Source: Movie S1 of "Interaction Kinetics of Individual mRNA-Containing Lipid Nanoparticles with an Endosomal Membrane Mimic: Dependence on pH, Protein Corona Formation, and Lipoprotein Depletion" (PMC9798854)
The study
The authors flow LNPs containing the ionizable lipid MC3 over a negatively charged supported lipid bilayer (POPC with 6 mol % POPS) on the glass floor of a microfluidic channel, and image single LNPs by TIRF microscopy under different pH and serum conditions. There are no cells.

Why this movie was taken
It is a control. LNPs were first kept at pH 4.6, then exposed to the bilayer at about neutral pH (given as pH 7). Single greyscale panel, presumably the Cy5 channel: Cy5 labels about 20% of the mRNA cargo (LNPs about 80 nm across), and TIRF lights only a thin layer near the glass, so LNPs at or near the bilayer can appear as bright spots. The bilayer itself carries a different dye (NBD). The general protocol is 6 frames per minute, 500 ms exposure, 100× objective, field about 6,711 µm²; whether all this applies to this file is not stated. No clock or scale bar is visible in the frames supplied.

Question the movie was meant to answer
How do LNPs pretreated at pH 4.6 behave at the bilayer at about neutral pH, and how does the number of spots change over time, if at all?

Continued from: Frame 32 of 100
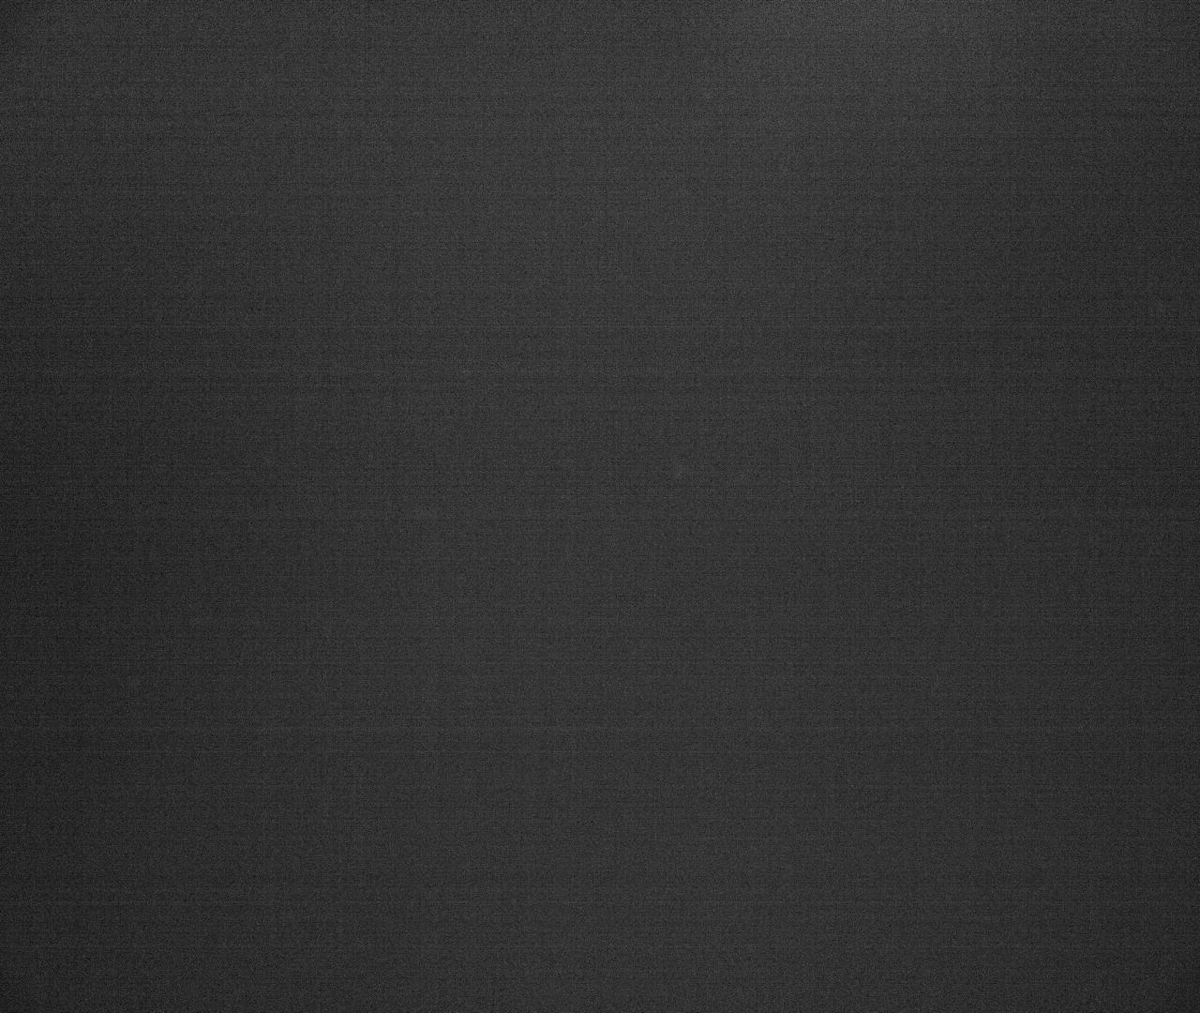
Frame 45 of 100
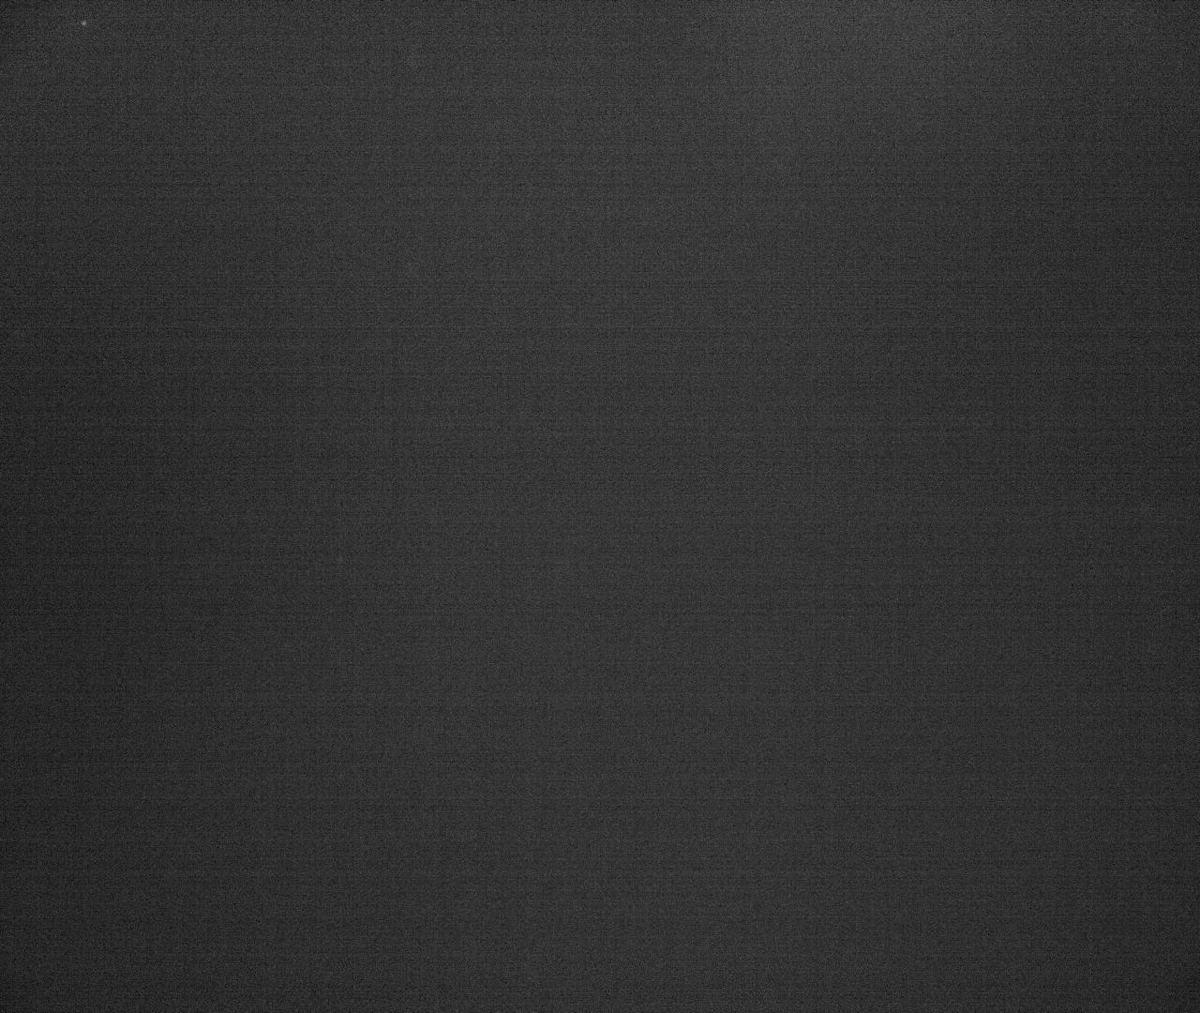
The bilayer now appears to hold its first LNP: a compact Cy5-mRNA spot appears near one corner of the field at frame 36 and is still there at frame 45, about 90 seconds at the general protocol's rate. A second, similarly clear spot near the middle at frame 39 is gone by frame 40, seen in that one exposure only, so most contacts still fail. This amends my frame 32 view of brief contacts at most.

The lasting particle shifts by about half a micrometre between frames 36 and 37 and then stays essentially fixed, without obvious spreading or loss of signal, so it gives no sign of fusion or mRNA release. Anchored only to mobile POPS, it might be expected to drift; probably it is pinned at a bilayer defect, or is an unusual LNP with more exposed MC3 or less PEG. Its survival shows that bound cargo is detectable and makes bleaching a weaker explanation for earlier losses, as does the abrupt loss of the equally bright frame 39 spot. One capture is too rare to show that acid pretreatment left the population sticky.

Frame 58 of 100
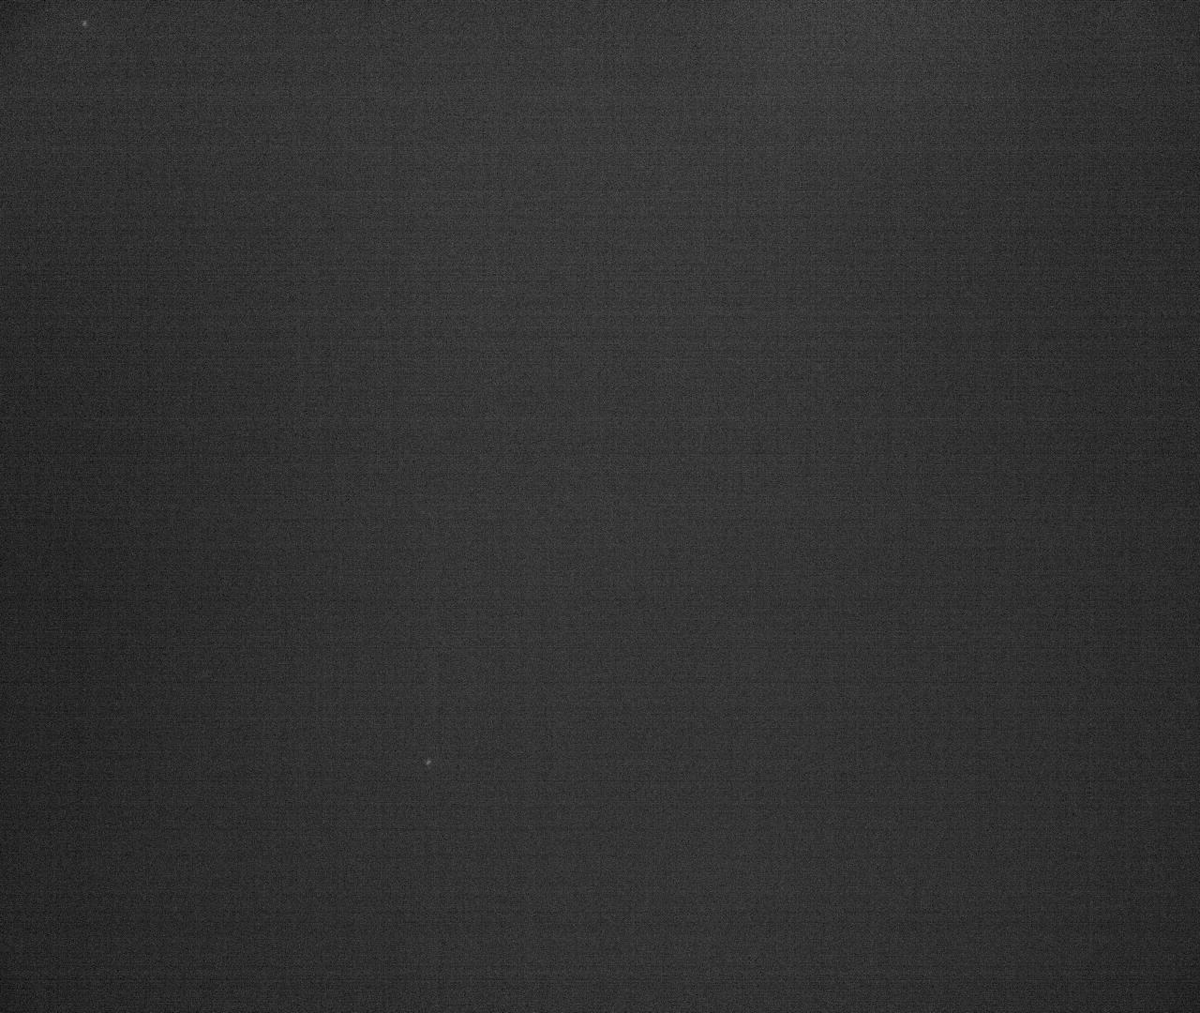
The bilayer now holds two LNPs: a second compact Cy5-mRNA spot, absent through frame 53, lands in the lower field at frame 54 and stays there through frame 58, while the LNP near the corner remains in place about 220 seconds after frame 36 at the general protocol's rate. Brief contacts still outnumber such captures. Three faint signals appear together at frame 48, well apart and so from different particles if they are LNPs, and all have left by frame 49.

The new LNP shows no obvious movement over about 40 seconds, and the older one none over more than three minutes. MC3 LNPs tethered to an anionic bilayer near pH 7.4 creep at roughly 0.002 µm² per second (PMC12673520), which would carry the older particle about a micrometre in that time. It is therefore probably held by many contacts, or at a defect where it touches glass; the newer one cannot be judged yet. Neither spreads. The older has lost about a fifth of its signal, slowly, which suits bleaching better than fusion, where cargo signal dropped abruptly in related work (PMC11363135). Two captures make "one unusual particle" less compelling, but acid-altered LNPs and pre-existing sticky sites would look the same here.

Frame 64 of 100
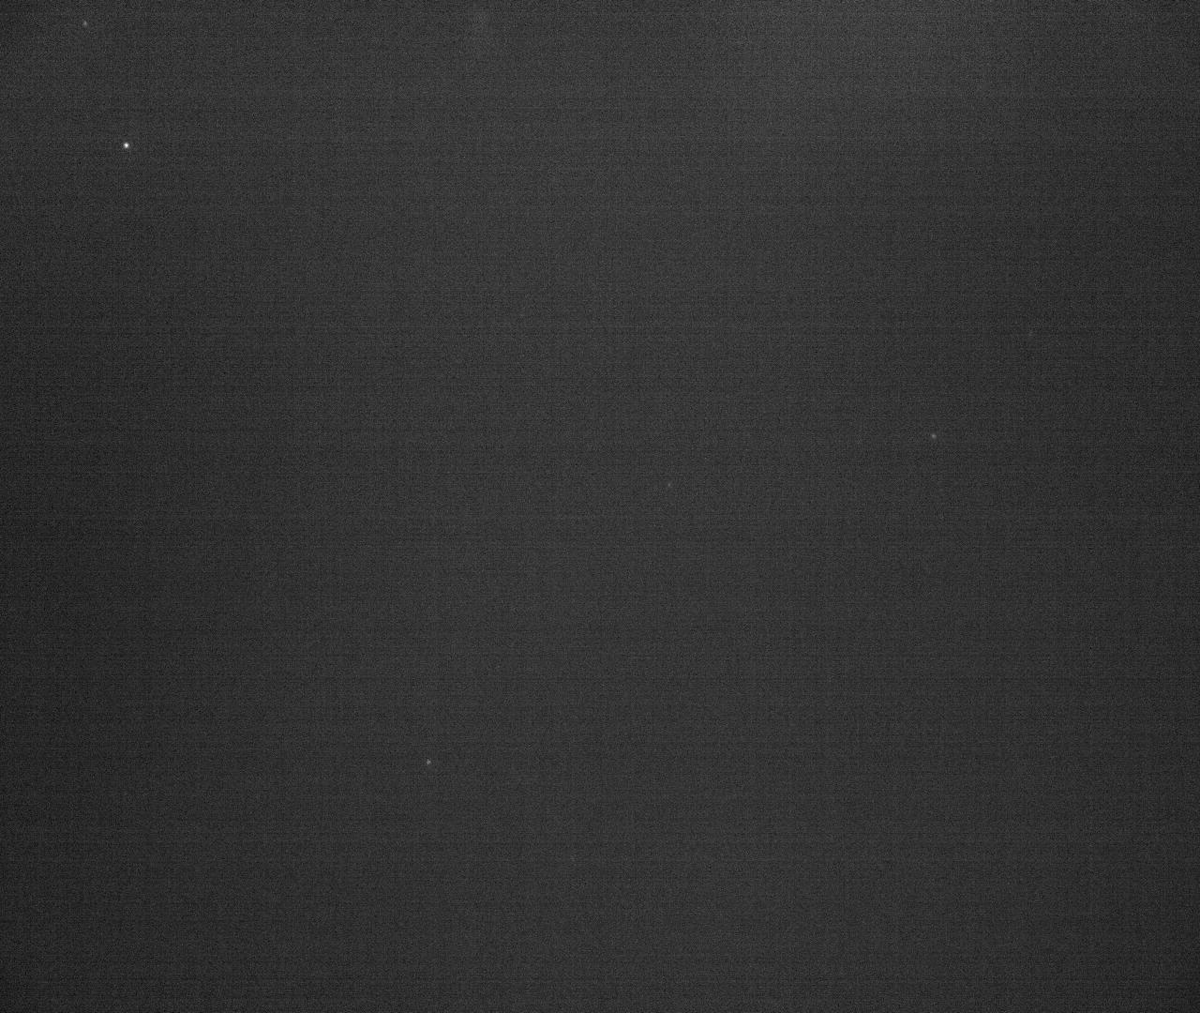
The LNPs now show how capture happens: particles travel along the bilayer before they arrest. A Cy5-mRNA spot, brighter than the two held LNPs, appears near the corner LNP at frame 59, lies roughly 6 then 2.5 µm further on in the next two frames (if the stated field applies), and stays fixed from frame 61. A much fainter spot near the middle shifts the same way from frame 60 and stops at frame 63. Another dim point, in the right half, moves about 1 µm between frames 60 and 61 and then holds its place, probably a dimmer capture.

The shared direction of the two long movers suggests that flow carries weakly tethered LNPs along until they meet a defect or gain enough contacts. A particle that detaches and re-lands could look similar at this frame rate. The bright LNP may carry more labelled mRNA, or be a merged cluster, which reopens the acid-merging idea I found no sign of at frame 23; the dim points may be LNPs with little label, or single mRNA molecules. Both earlier LNPs remain, and another clear spot at frame 64 is untested. Three LNPs are thus clearly held, perhaps more, so slow accumulation is becoming plausible, though still sparse.

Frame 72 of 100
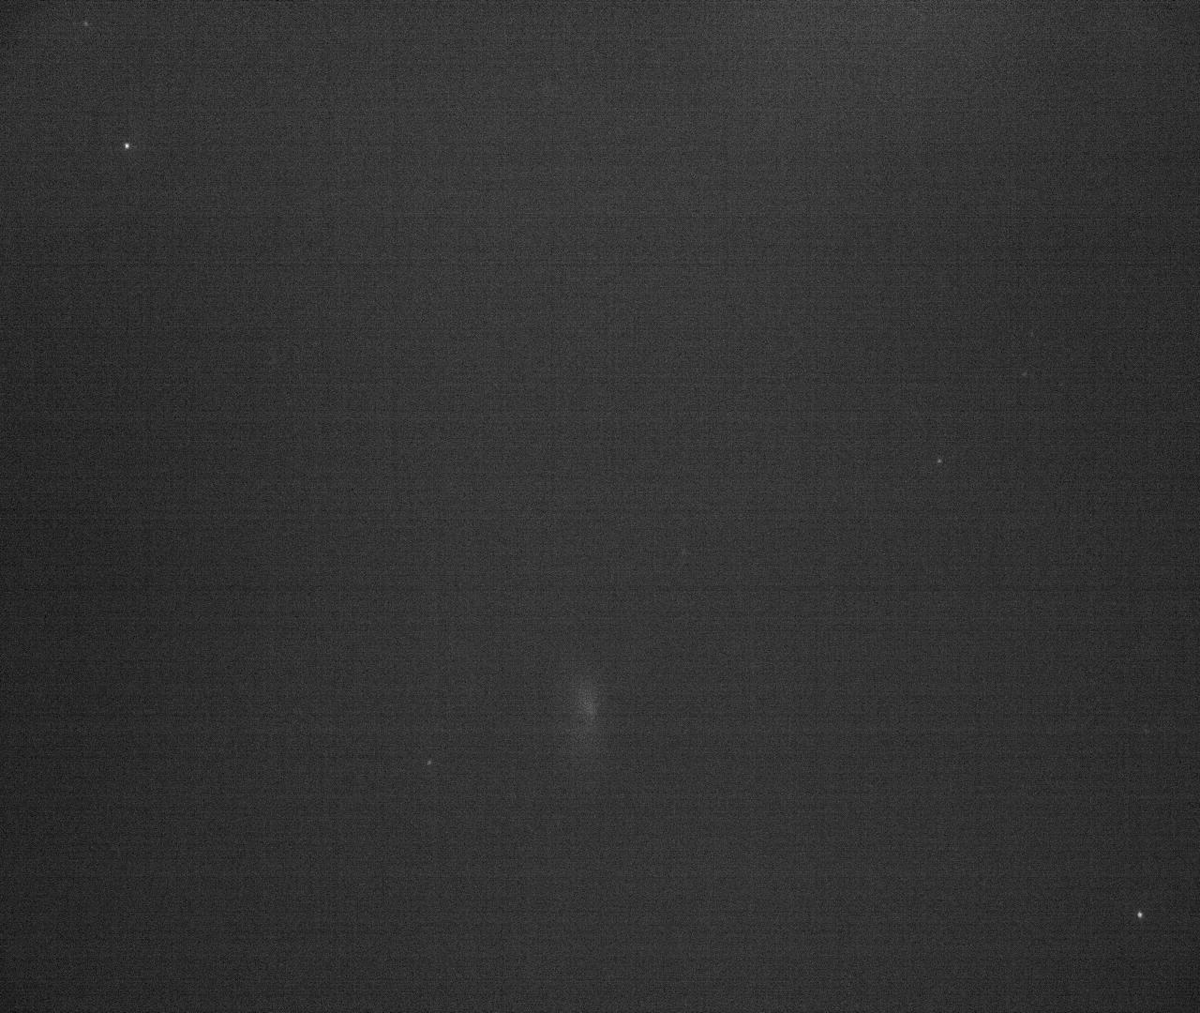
The bilayer holds a fourth clear LNP: the spot left untested at frame 64 advances about 2 µm by frame 65, roughly in the direction the bright LNP travelled, then stays put for about 70 seconds. That repeats the glide-then-arrest sequence. The three earlier LNPs remain in place without spreading. The faint middle particle that stopped at frame 63 sets off again at frame 67 and can be followed onward in the same general direction to frame 72, so a pause is not always capture. Two dimmer points are held in the right half, one since frame 61 and one near the side edge since frame 65.

Two arrivals at frame 72 differ. A compact, bright Cy5-mRNA spot near the far corner resembles a landed LNP but is untested. The broad cloud below the centre, several micrometres across, is stretched along the axis in which LNPs glide and carries roughly ten times the signal of the brightest held LNP, with nothing resolvable at its place in frame 71. One LNP could hardly supply so much, so it is probably a large aggregate swept past out of focus, which would suit particle merging. Fusion of a single docked particle fits poorly. Captures are adding up slowly, so some lasting stickiness, perhaps in a minority, remains possible.

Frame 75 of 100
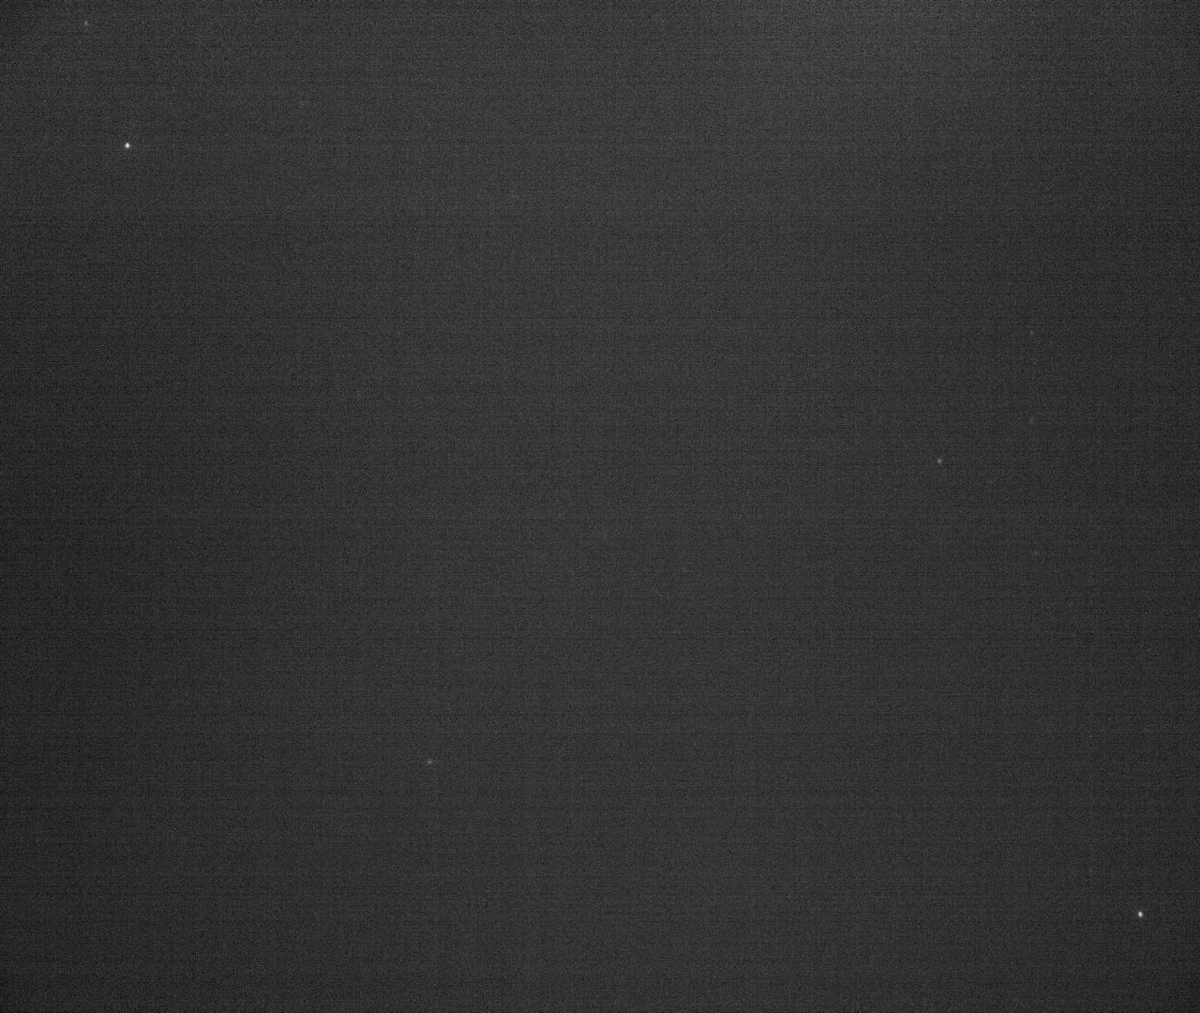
The bilayer now holds a fifth clear LNP: the bright Cy5-mRNA spot left untested at frame 72, near the far corner, stays fixed through frame 75, about 30 seconds at the general protocol's rate, as do the four earlier ones. Dimmer particles are captured too. One beyond the fourth LNP advances about 3.5 µm by frame 73, then stays put, another glide-then-arrest, while two other faint points remain in place throughout. My count of clear spots therefore probably understates binding. With only about a fifth of the mRNA labelled, dim LNPs may simply carry fewer dyes, and bright ones more dyes or merged cargo.

The cloud is gone by frame 73 and leaves no bound remnant. That fits an aggregate swept past better than a docked LNP, although released mRNA would also disperse. Weak signals near the middle still come and go, so binding remains selective. Scattered arrest sites suit either a sticky minority or bilayer defects.

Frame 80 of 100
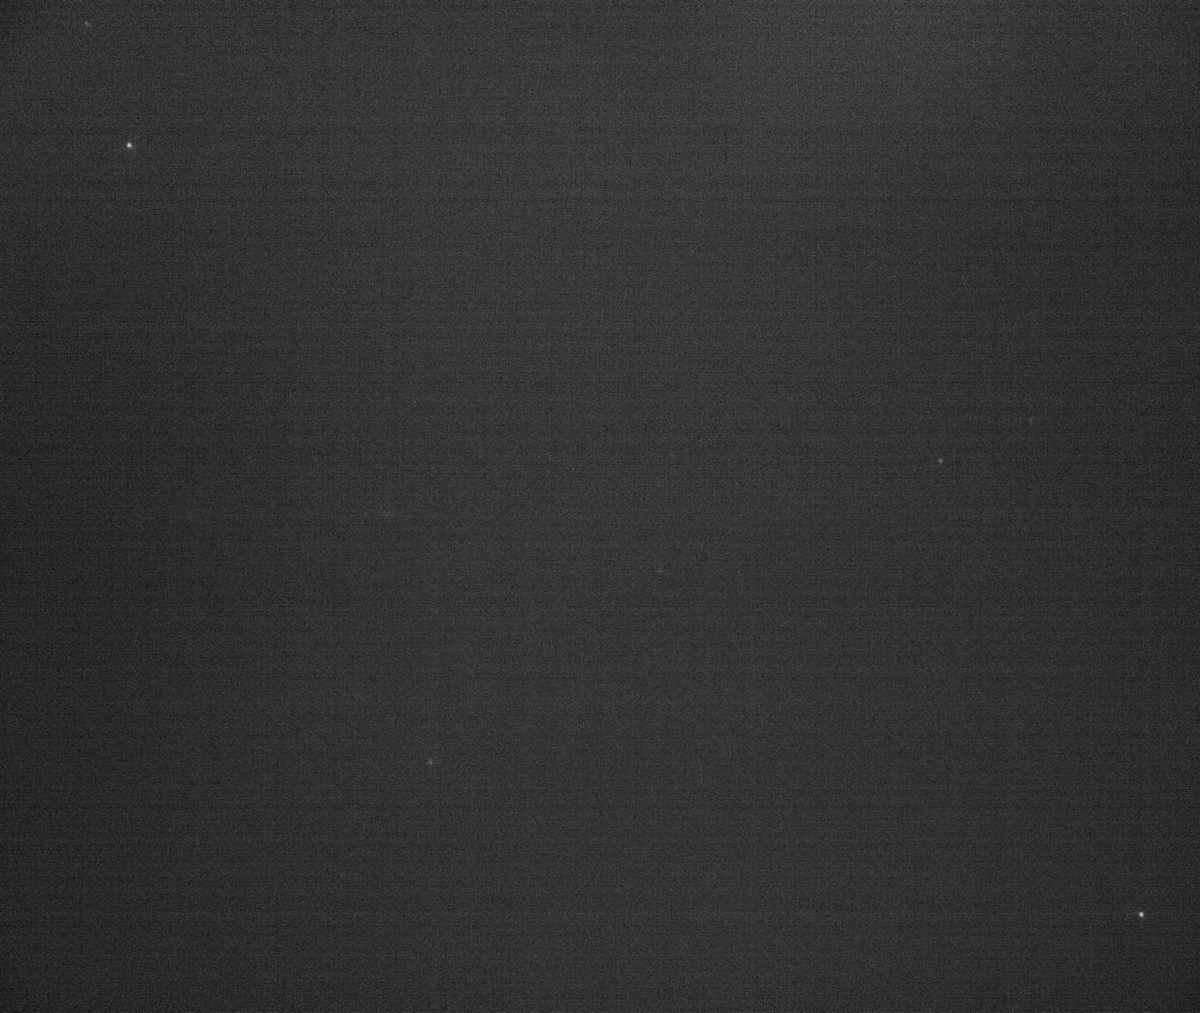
The bilayer keeps its five clear LNPs and the three dimmer captures, but gains no confirmed new one, so over about 50 seconds at the general protocol's rate, arrivals outnumber lasting captures. The dim points flicker near the noise in single frames yet recur at the same places, so they are bound particles with little label, whether LNPs or single mRNA molecules.

The five clear LNPs hold their places without spreading, but all have dimmed smoothly since landing; the oldest, bound for more than seven minutes, has lost about two fifths of its Cy5-mRNA signal. A decline this gradual and shared suits bleaching, with a slight focus change adding to it here. Fusion in related work took away about 70% of the cargo signal within a fraction of a second (PMC11363135), and no held LNP does that, though slow leakage or lipid mixing would go unseen.

Several broad smudges at frames 76, 78 and 79, up to four at once, are gone from their places by the next frame. If they are LNPs, most still meet the surface too loosely to stay, which suits largely neutral MC3. The faint middle particle rests near one place from about frame 74 to 77; a small point about 2 µm away at frame 80 may be the same one and is untested.

